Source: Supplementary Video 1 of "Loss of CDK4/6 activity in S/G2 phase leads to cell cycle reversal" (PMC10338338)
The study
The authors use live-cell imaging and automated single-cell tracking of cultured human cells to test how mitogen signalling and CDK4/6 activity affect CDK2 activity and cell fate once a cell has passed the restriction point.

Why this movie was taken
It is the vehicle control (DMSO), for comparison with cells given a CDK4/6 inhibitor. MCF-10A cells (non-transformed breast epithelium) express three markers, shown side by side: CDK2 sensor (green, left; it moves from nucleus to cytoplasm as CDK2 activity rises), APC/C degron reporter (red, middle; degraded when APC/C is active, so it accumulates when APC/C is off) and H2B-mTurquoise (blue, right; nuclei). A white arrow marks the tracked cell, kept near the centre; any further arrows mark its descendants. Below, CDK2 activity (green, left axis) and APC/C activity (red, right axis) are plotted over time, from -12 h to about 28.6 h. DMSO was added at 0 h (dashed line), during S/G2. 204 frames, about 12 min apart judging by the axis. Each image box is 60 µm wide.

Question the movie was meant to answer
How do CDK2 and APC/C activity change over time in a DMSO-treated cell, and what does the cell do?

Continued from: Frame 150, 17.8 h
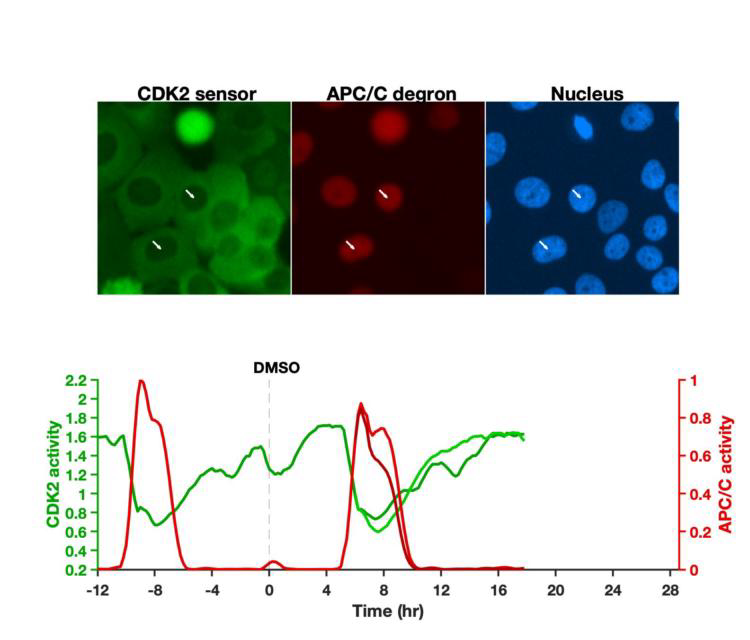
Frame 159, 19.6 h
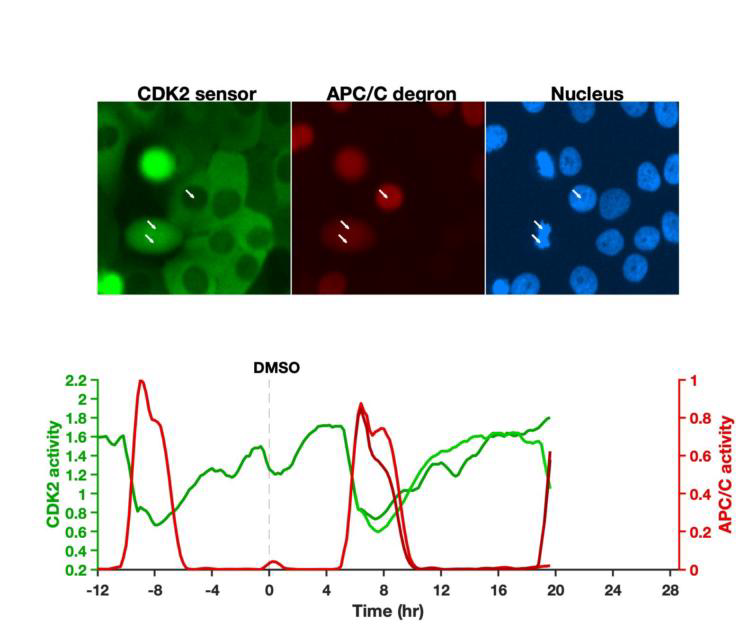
One sister has entered mitosis, about 13 h after her birth, while the other stays in late S or G2. The dividing sister's nucleus is still intact at 19.2 h; by 19.6 h her chromosomes are condensed into a compact, irregular mass and both reporters have spread through the cell after envelope breakdown, so she is probably in prometaphase. Two arrows already mark her, but her chromosomes have not clearly separated. Her CDK2 reading falls to about 1.05 and APC/C reaches about 0.6, yet degron remains, so mixing and smoothing probably explain much of this. She had the lower CDK2 early in G1, then climbed more smoothly. Her sister's reading rises to 1.8 with bright nuclear degron, perhaps including CDK1.

The neighbour at metaphase separates its chromosomes by 18.0 h as its degron vanishes, fitting APC/C-Cdc20 release. Another degron-positive neighbour has condensed chromosomes at 19.2 h and a plate by 19.6 h.

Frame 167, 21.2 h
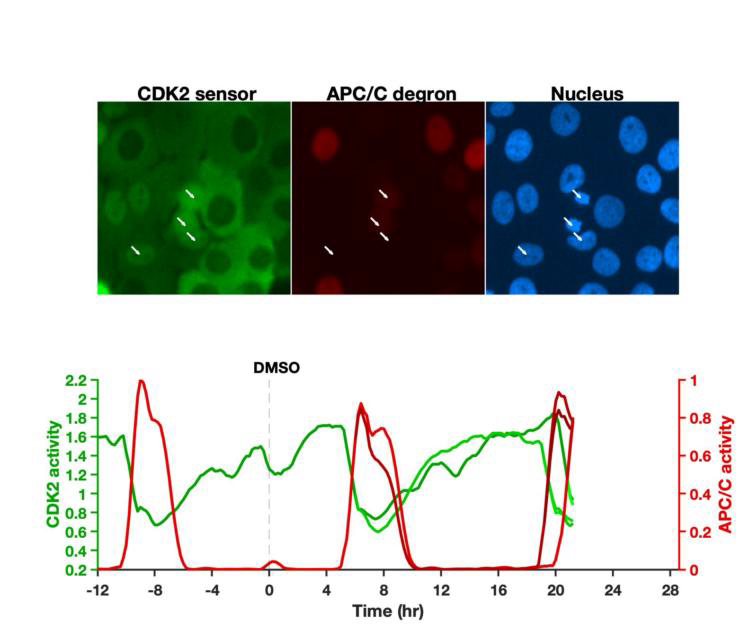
Both sisters complete mitosis about an hour apart, so the lineage treated with vehicle in S/G2 has now divided twice. The first sister aligns her chromosomes into a narrow plate at 19.8 h while degron still fills the cell. By 20.0 h her chromosomes have separated and the degron is almost gone, as expected once spindle attachment releases APC/C-Cdc20. Her daughters' CDK2 readings sink to about 0.7.

The second sister keeps an intact nucleus through 20.4 h. At 20.6 h degron begins to leak into the cytoplasm around a still smooth nucleus, so her envelope is probably giving way. By 20.8 h her chromatin is condensed and both reporters fill the rounded cell, and by 21.2 h two chromatin masses have separated with almost no degron. Her CDK2 curve falls from about 1.85 well before breakdown, again suggesting smoothing. Her late high reading therefore led to mitosis, possibly with help from CDK1. The small asynchrony probably reflects ordinary variation in S/G2 length.

The plate-stage neighbour also divides by 19.8 h. All four granddaughters have high APC/C activity, about 0.75-0.8, but their next fate remains open.

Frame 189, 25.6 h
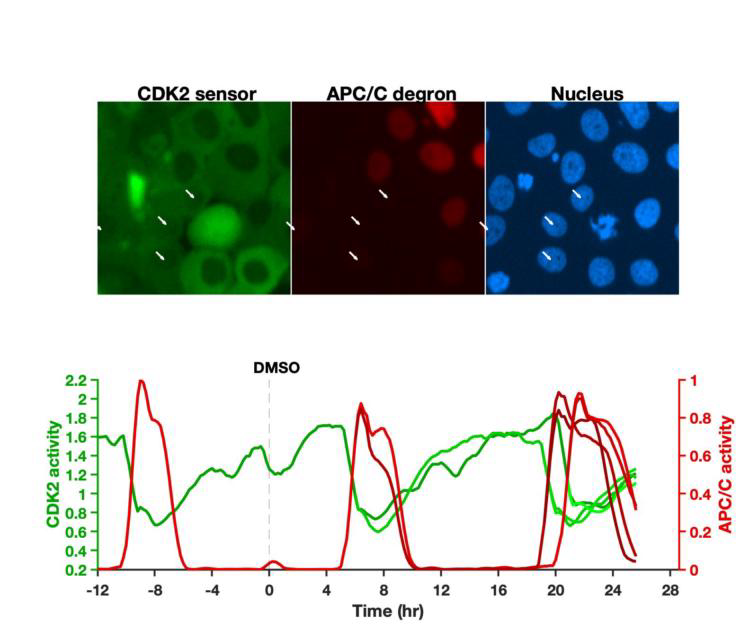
The four granddaughters move through G1 toward another S phase without a quiescent pause so far, repeating their mothers' course. Their chromatin decondenses into small oval nuclei with visible nucleoli by about 23.4 h. CDK2 activity rises from roughly 0.7-0.9 to 1.1-1.25, beginning before most of the APC/C decline, probably as continuing CDK4/6 signalling supports cyclin E-CDK2. APC/C activity falls to about 0.05 in the earlier-born pair but only to about 0.3 in the later-born pair, much as expected from their one-hour age difference. None shows clear degron yet, so S-phase entry is near but not established.

The neighbour just above them gains degron, suggesting S-phase entry. A large neighbour that excluded the sensor but lacked detectable degron has condensed chromosomes and a rounded, sensor-filled body by 25.6 h, again supporting low reporter expression. Another neighbour, previously in a degron-free, sensor-retaining state, abruptly contracts at 24.6 h. Its chromatin becomes compact by 24.8 h, then buds off a small fragment by 25.4 h while its body becomes narrow and ragged, so it is probably dying, perhaps by apoptosis, rather than dividing.

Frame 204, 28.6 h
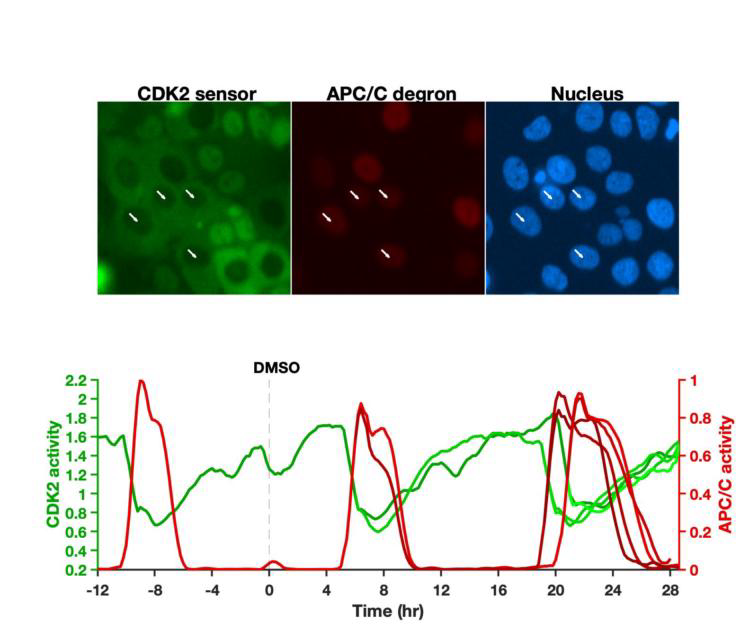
All four granddaughters have very probably entered S phase, so the vehicle-treated lineage has begun another round without a quiescent pause. APC/C activity nears zero at about 25-26 h in the earlier-born pair and about 27 h in the later-born pair. Faint degron appears in all four nuclei, first in the earlier-born pair, while CDK2 climbs to about 1.35-1.55 as the sensor leaves the nucleus. Their G1 lasted about 5-6 h, against 3-4 h in earlier generations, perhaps because crowding or depleted growth factors weaken mitogen signalling. The movie thus shows CDK2 staying active through S/G2 and falling only around mitosis, then rebuilding.

The low-degron neighbour divides abnormally. Its chromosomes form a three-armed plate by 26.0 h, which hints at a multipolar spindle, and separate by 26.4 h with a small third mass lagging between them. Two sensor-retaining nuclei and a small extra body remain; the body also gathers sensor, as a micronucleus with its own envelope would. A degron-positive neighbour divides normally by 27.2 h. The shrunken cell loses its bright sensor and leaves only a compact chromatin remnant, supporting death.

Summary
These MCF-10A cells enter S phase by building CDK2 activity and shutting off APC/C, then reset both at mitosis. From other work, CDK4/6 and E2F drive this build-up, Emi1 and CDK2 restrain APC/C, and APC/C destroys cyclins at mitotic exit. The tracked mother, with high CDK2 and nuclear degron at -12 h, divided at about -9.2 h. Her daughter shut off APC/C by about -5.8 h and was probably in S phase when DMSO was added. Her CDK2 dipped briefly to 1.2, rose to 1.7, and she divided at about 6.2 h. Both of her daughters shut off APC/C near 10 h, raised CDK2 to 1.6-1.85, and divided at about 20.0 and 21.2 h. Their four daughters had APC/C near zero by 25-27 h and CDK2 at 1.35-1.55 by 28.6 h, so they had probably begun S phase. No tracked cell paused in quiescence. DNA replication and the upstream regulators were not measured.

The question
The movie answers this clearly for one lineage. After DMSO, CDK2 activity stays at about 1.2 or above and climbs to 1.7 while APC/C stays essentially off, apart from a bump to 0.04 (0-4.8 h). The curves then swap, and the frames at 5.8-6.4 h show envelope breakdown, a plate, separated chromatin and degron loss: the cell divides. Its descendants repeat the cycle (10-21.2 h), and the granddaughters begin again (28.6 h). Timing at mitosis is approximate, because reporter mixing distorts the readings and the curves appear smoothed. In two companion movies with a CDK4/6 inhibitor the plots differ: one cell divides but its daughters hold CDK2 at about 0.5 or below with APC/C on, and another loses CDK2 from about 6 h and then turns APC/C back on without CDK2 recovering. One lineage each gives no population frequency.

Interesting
G1 seems to lengthen: APC/C reaches near zero about 3 h after birth in the treated cell, about 4 h in her daughters and 5-6 h in her granddaughters. Crowding, spent medium or accumulating light damage could raise p21 or weaken mitogen signalling; in other MCF-10A work, a delay in switching CDK4/6 back on after mitosis lengthens G1 (PMC7213986). The trend is clear here, but the cause is a guess. Vary density, medium renewal and light dose across many lineages, with a p21, ERK or CDK4/6 reporter.

CDK2 falls from 1.5 to 1.2 around DMSO addition, starting slightly before 0 h, as cells change shape and the image background jumps. Both companion inhibitor movies show a similar dip, APC/C bump and background jump at 0 h, so the cause is very probably handling or imaging, spread by smoothing, rather than vehicle chemistry or an early drug effect. Compare mock medium changes, undisturbed wells and unsmoothed traces.

A neighbour without detectable degron forms a three-armed plate and leaves a probable micronucleus beside two sensor-retaining nuclei (26.0-28.6 h). A multipolar spindle could cause this, and missegregation might trigger p53 and arrest the progeny. I am fairly confident of the abnormal division but not of its cause or of arrest. Follow them longer, with centrosome, centromere and p53 or p21 markers.

